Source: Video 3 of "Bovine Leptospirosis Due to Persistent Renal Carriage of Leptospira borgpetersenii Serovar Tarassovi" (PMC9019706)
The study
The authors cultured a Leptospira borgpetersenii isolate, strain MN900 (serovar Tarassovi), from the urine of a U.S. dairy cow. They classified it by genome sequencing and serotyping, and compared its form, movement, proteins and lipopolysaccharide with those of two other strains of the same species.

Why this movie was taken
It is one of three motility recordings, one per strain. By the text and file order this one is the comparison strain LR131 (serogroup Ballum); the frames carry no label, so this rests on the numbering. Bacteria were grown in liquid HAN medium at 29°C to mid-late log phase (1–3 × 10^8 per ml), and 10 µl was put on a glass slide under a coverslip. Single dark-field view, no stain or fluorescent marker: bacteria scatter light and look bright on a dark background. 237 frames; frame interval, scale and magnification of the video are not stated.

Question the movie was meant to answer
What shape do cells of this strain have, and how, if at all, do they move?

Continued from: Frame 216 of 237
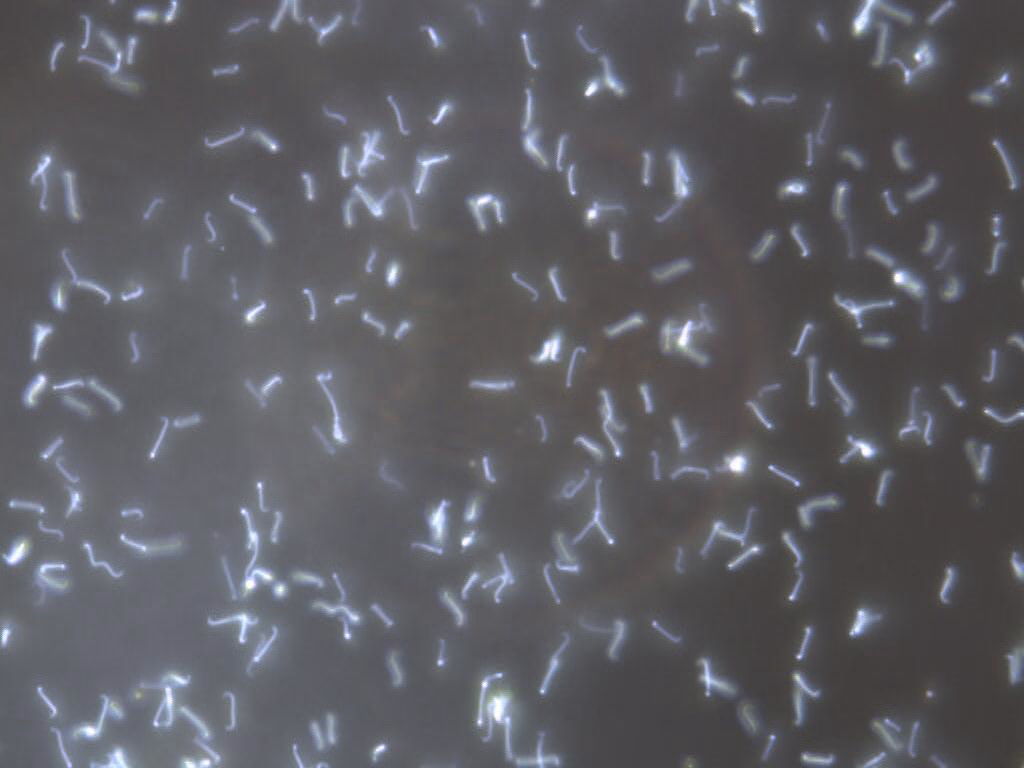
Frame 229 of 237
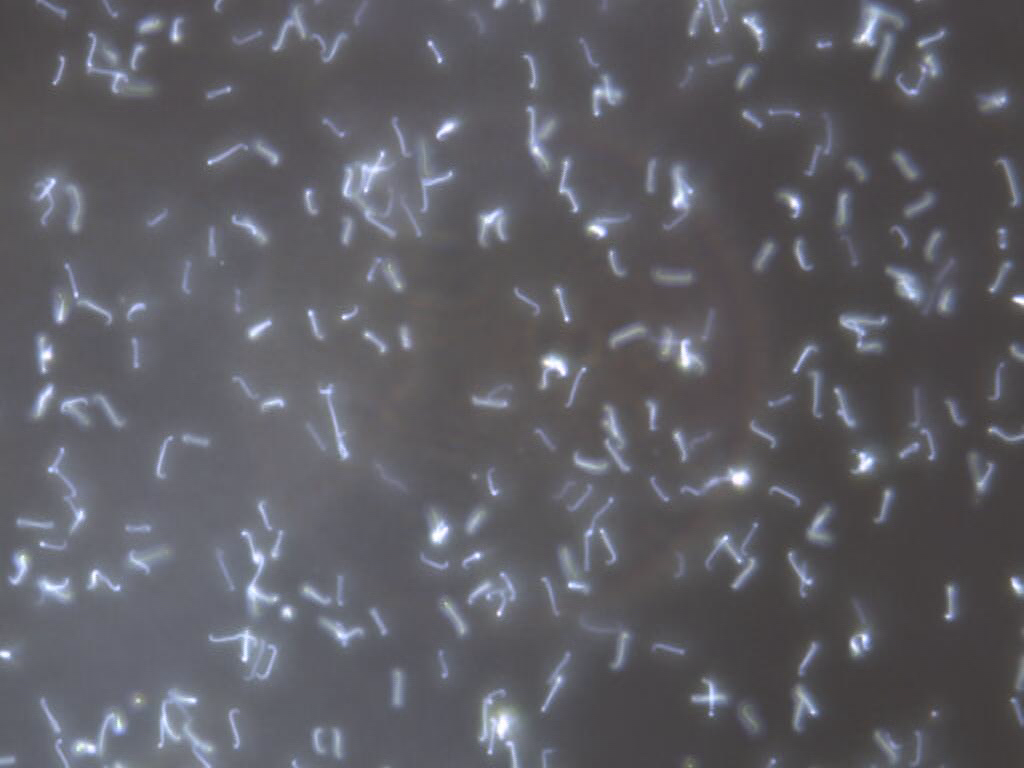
Most cells still gyrate in place on their flagellar motors while drift carries them by up to about half a body length, but the small straight swimmer keeps outpacing that drift, by about 0.6 body length, along its own axis. A wavy cell beside the bright compact body keeps changing between arch, S and zigzag, then stretches out along its axis until its tip overlaps that body. Unfolding explains this reach as well as swimming does. Elsewhere, a bright compact cell opens into a loop late on, which again suits end bending combined with tilting.

A Y-shaped group comes apart steadily, freeing one leg as a separate hooked cell, so overlap again explains the group better than firm attachment or branching. In a crossed pair, the hazy partner slides sideways past the upright one until they form a plus. Thrust is possible, but sideways flow at the hazy cell's depth would look the same.

Overall, the movie firmly shows bent-ended cells that reshape actively. Swimming is done by a minority, in bouts, and is well supported where cells run upstream, follow curved paths along their own axes, or keep outpacing their neighbours.

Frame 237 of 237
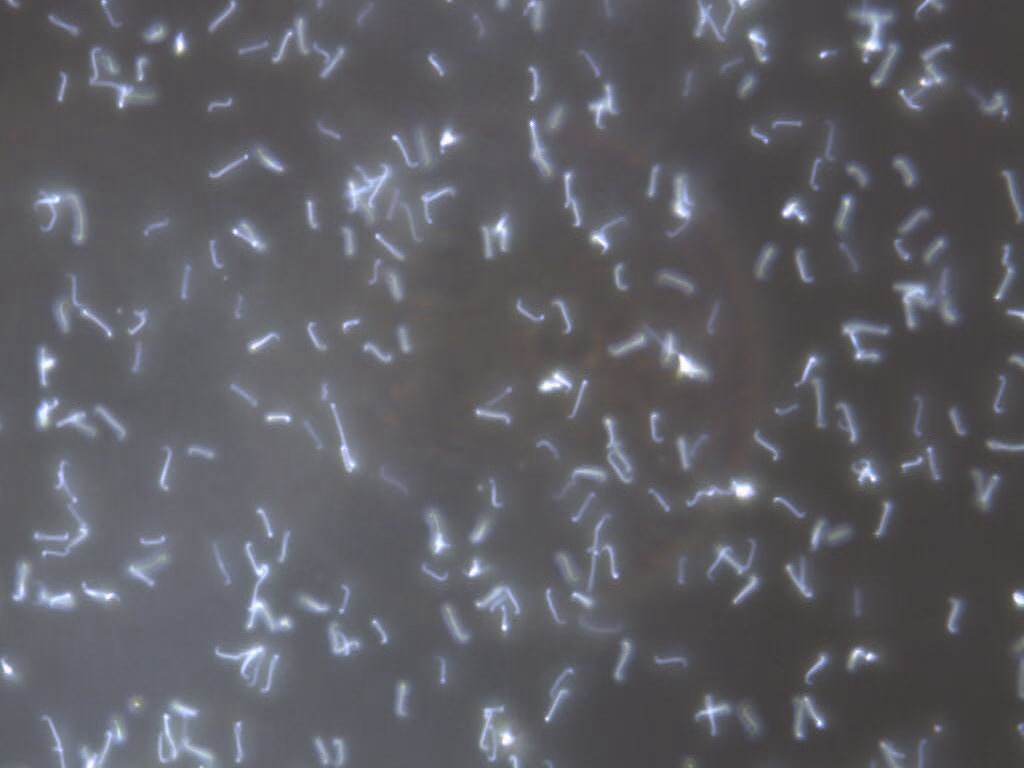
The cells finish the movie still reshaping in place on their flagellar motors, with no strong swimmer standing out from a shared drift of about a quarter of a body length. The small straight swimmer has slowed nearly to the drift and now shows a clear hook at its rear end. The wavy cell beside the bright compact body folds into a deep hook, then stretches into a wave again within eight frames. Both keep nearly the same spacing, so its earlier reach is better explained by unfolding than by swimming; continued contact could reflect overlap or adhesion.

A bright ring-like cell opens early into an arch and stays open, as tilting plus end bending would produce. Several short cells that looked nearly straight or shallow now show hooks, again suggesting that straight outlines can hide bent ends.

A hazy V parts into an upright cell and a separate hazy one, favouring overlap over attachment. Overall, bent-ended cells that gyrate in place are the rule; a minority swim in bouts, and depth-dependent flow can mimic some but not all of their travel.

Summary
Leptospira borgpetersenii cells move by rotating one periplasmic flagellum at each pole inside the envelope; in other Leptospira this bends the ends and counter-rotates the coiled body. Here the motors themselves are unseen, but their probable output is clear. From frame 1 the cells are slender, with straight shafts and often hooked ends. From frames 1–15 onward, they switch between straight, hooked, C, S and zigzag outlines while mostly gyrating in place. In the study's first recording, cells drift similarly but hardly change outline from frame to frame, so drift and Brownian motion alone need not produce this reshaping. A steady shared drift moves cells and inert-looking specks together throughout, so much of the displacement is flow. A minority swim, in bouts. One faint cell follows a curved course along its own axis (frames 1–25); a hazy rod makes a U-turn, runs upstream, meets another cell and leaves (frames 26–114); an upright cell and a second crossing the drift swim at the same time (frames 67–143 and 79–134), and the upright one then stops; a small straight cell travels about three body lengths beyond the drift (frames 178–229) and then slows. Hazy cells moving sideways together (frames 203–216) show that flow at another depth can mimic some of this. Gyration continues to frame 237. Frames are the only time units, because the interval is not stated, and about one step in eleven shows doubled drift, so frames are probably missing.

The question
Shape is fairly clear at this resolution: the cells are thin, with straight shafts and one or both ends often hooked (frames 1, 67, 237). Some straight outlines hide bends that appear later (frames 55–67, 122–134). The fine helix is not resolved. Movement is also clear in kind: most cells repeatedly reshape and gyrate without travelling far (frames 1–15, 67–89, 229–237). Swimming by a minority is well supported: upstream travel and curved paths that follow the cell's own axis (frames 1–25, 26–69) are hard to explain by flow, and about one in six tracked cell segments travels along its axis in a way that is not simple lagging, against about one in thirty in the first recording. Swimmers gain roughly 0.02–0.08 body length per frame; true speed and rotation direction cannot be read. The leading end is rarely clear, although one swimmer trails a hook (frames 84–111). The strain's identity rests on file order.

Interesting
First, some outlines recur within about 4–12 frames (deep-C cell, frames 46–90), but at uneven gaps, and the cells as a group show no preferred period. In other Leptospira the body turns near 100 Hz and the spiral end near 50 Hz (PMC8837006), far faster than ordinary video, so these changes may be aliased rotation or slower switching of end shape. Confidence is low for either. High-speed dark-field imaging of tethered cells, with killed cells as a control, would test this.

Second, most cells stay in place while a few travel in bouts. Those staying may have matching ends, as in non-translating cells of other Leptospira (PMC8837006), or lack traction in thin medium. Confidence is high for the difference, low for either cause. Tracking both ends at higher magnification, in media of different viscosity and with flow stopped, would separate these.

Third, many apparent L, V and Y groups come apart (134, 166, 229), and one broad cup formed when a swimmer met another cell and dissolved when it left (67–89), suggesting overlap or brief encounters more than firm adhesion; one wavy cell stays beside a compact bright body (216–237). Confidence is moderate for overlap, low for adhesion in the persistent pair. Recent division could explain some end-to-end pairs, but not that cup. Three-dimensional tracking with membrane dye would distinguish overlap, adhesion and division.

